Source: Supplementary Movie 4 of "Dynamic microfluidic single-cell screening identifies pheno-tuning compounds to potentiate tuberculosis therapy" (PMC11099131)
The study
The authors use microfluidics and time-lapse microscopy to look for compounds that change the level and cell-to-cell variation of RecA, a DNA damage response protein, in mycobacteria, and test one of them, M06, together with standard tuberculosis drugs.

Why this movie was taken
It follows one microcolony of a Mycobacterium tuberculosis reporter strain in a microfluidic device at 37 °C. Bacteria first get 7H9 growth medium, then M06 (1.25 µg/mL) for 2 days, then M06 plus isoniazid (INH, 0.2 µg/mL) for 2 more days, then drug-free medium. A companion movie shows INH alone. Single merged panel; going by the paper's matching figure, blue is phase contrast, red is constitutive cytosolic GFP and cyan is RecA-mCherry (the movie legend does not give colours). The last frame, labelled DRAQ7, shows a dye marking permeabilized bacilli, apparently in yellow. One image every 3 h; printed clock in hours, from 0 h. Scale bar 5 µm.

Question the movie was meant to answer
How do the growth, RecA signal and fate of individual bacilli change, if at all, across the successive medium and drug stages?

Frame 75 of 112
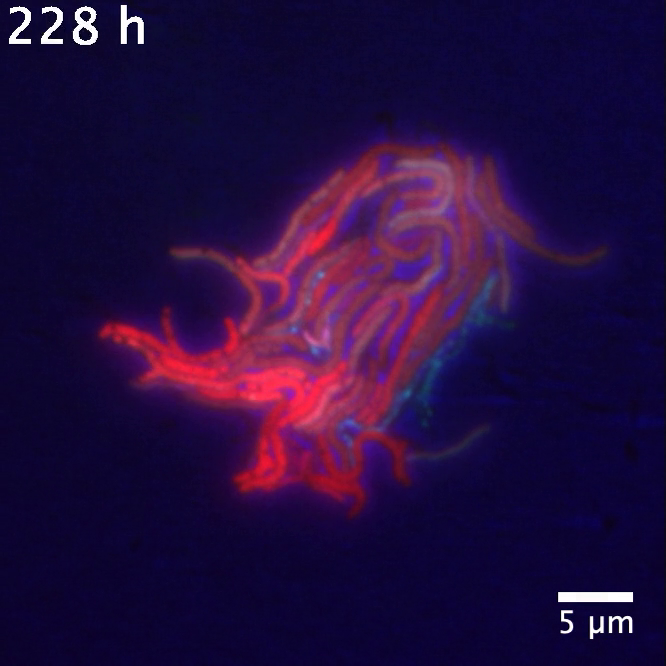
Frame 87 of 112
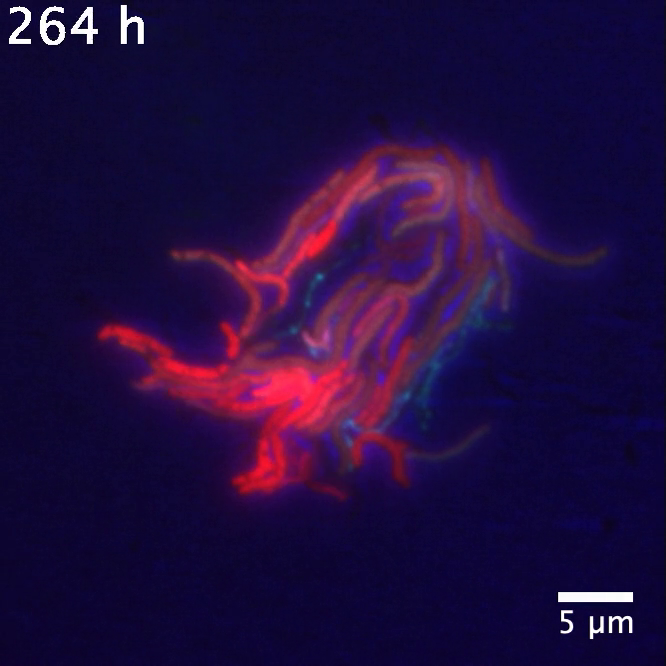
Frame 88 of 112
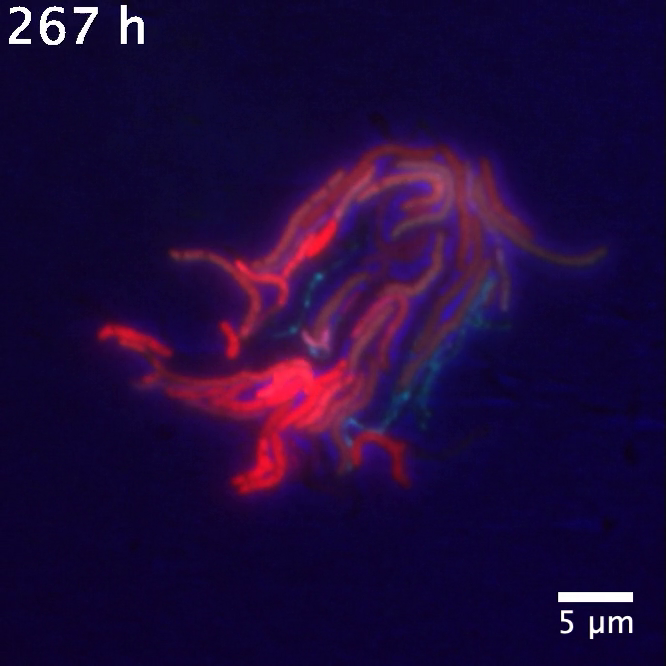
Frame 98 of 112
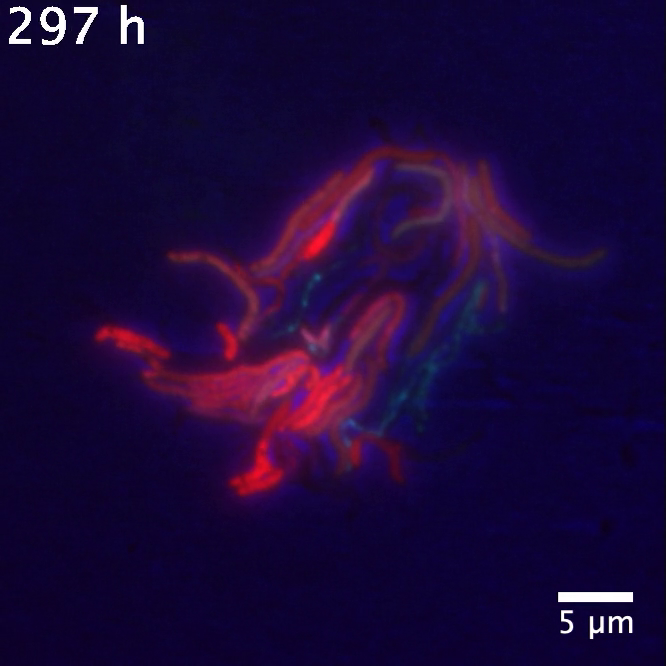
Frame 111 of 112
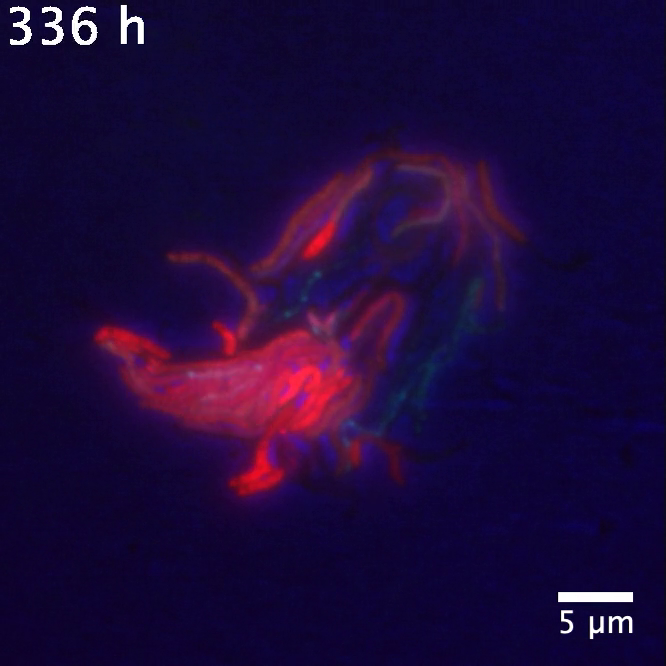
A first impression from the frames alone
Near-synchronous loss of several separated bacilli about 100 h after drug removal. Between 264 and 267 h several bacilli in different parts of the colony lose fluorescence in one 3 h step, whereas deaths before and after look more scattered. They do not all touch one another. Possible causes are a shared mechanical or medium disturbance, osmotic or pressure change acting on weakened walls, or coincidence. It also clears space beside the regrowing files. The notes leave the synchrony unexplained.

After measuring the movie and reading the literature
Several drug-damaged TB bacilli emptied within three hours
About four days after the drugs were washed out, roughly four to six patches of tuberculosis bacilli in one colony abruptly lost their fluorescence between two images 3 h apart, but given how often bacilli were being lost then, a burst this size is only marginally more than chance would give.

Two tests that would settle this could not be run: the pump and stage logs, and loss times in the other ten microcolonies. What follows rests on one step in one colony.

Bacilli treated with M06 and then M06 plus isoniazid go on dying for days after the drugs are removed. The first reader noticed that several vanished together between 264 and 267 h. From frame 87 to 88, five patches lose GFP and RecA-mCherry at once: left arm, middle, right flank, lower edge and a slender rod at lower right. They make up about 15% of the fluorescent area. Each was steady in the step before, and four sampled survivors barely changed. The frame did not shift or defocus, the clock is regular and debris stayed put, so this is not an imaging artefact. The slender rod leaves a dark body in phase, so it emptied without detaching. Two rods brighten in phase and two patches show no measurable phase change. Lysis or leakage is my inference; for four of the five, removal is not strictly excluded.

The synchrony is weaker than it looks. This is the largest loss step, with 5 of 24 patches in frames 77-99, but three steps earlier another group was lost together, and one item here is its remnant. Under random timing a step this crowded has p 0.025 to 0.13 depending on threshold, and 0.035 to 0.09 when the death rate may vary. If patches are merged to four it is 0.36; if they are six, 0.019; weighted by area, 0.03. There is no excess over 12 h windows (p 0.48), and patches lost together are no closer than random ones (p 0.25). The isoniazid-only movie also has steps with five or six losses.

A shared disturbance remains possible: areas of one device received medium from a syringe pump, and the pooled count in Fig. 5c has a small kink at about 252-261 h. The curve is nearly flat at 264-267 h, so the kink fits the earlier loss better. A lower-left group moved 2.6 px in this step, which may be cause or consequence. GFP later rises in the left-arm area, in line with the reader's remark about cleared space.

The paper reports the underlying biology, more lysis and a falling count, without timing within a colony. The nearest other paper I opened counts isoniazid lysis of M. smegmatis over time. What is left as new is only a borderline bunching, best read as ordinary delayed lysis with chance clustering.

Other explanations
1. Local mechanical coupling, one failure freeing space or shifting load. About 15%. For: a lower-left patch moved 2.6 px at 88, its largest in frames 78-100; flank and slender patches are 17 px apart. Against: patches lost together are no closer than random, p 0.25, some are 163 px apart, and movement may be a consequence.
2. Shared device or medium disturbance (osmotic, pressure, bubble). About 15%. For: separated patches fail within 3 h; Methods put three cultures in different areas of the device with medium from a syringe pump; pooled Fig. 5c (11 microcolonies) has a small kink at about 252-261 h by my reading. Against: that curve is nearly flat at 264-267 h; debris, frame and focus did not move. The kink fits the 258 h losses better. Fig. 5c was read by eye with a few hours' error. Untested: logs, other positions.
3. Flow detachment of several cells. Under 5%. Excluded for 1 of 5 patches; no general movement, but mid and flank rods brightening in phase would also fit removal.
4. Imaging artefact or hidden time gap. Under 3%. Clock regular, sampled survivors nearly unchanged, losses persist.

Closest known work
PMC11099131 (source, opened): same experiment; reports lysis and the pooled decline through washout; does not test synchrony.
PMC5589797 (nearest other paper, passages opened): M. smegmatis under INH in microfluidics, cytolysis events counted per frame and gathered over four hours, then washout. Same kind of event. Differs: other species, no M06, one wild-type cell lysed after INH removal; the passages read do not test bursts.
PMC13270088 (passages opened): INH weakens the wall so that a lysis reagent bursts the cells; not imaging, no synchrony.
PMC6266593 (abstract only): INH time-lapse of an M. smegmatis PBP mutant.
Left as new: only the unproven bunching in time. Searches 25, 26, 31, 32 and 37 found no report of it, over a limited open-access index.

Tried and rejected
Drift, defocus, clock gap: rejected. Flow detachment: rejected for the slender rod only. Neighbour coupling by proximity: not supported. First detector script failed on an import. The blue channel holds mCherry as well as phase; I subtracted 0.8 x green, a factor chosen by eye, so phase changes are qualitative. The detector does not separate touching bacilli, so counts are patches, not cells. Corrected from my first draft: p(max) already allows for picking the largest step; it does not allow for picking window or threshold. Movies 1 and 2 were not opened (M. smegmatis, hours, no such washout).

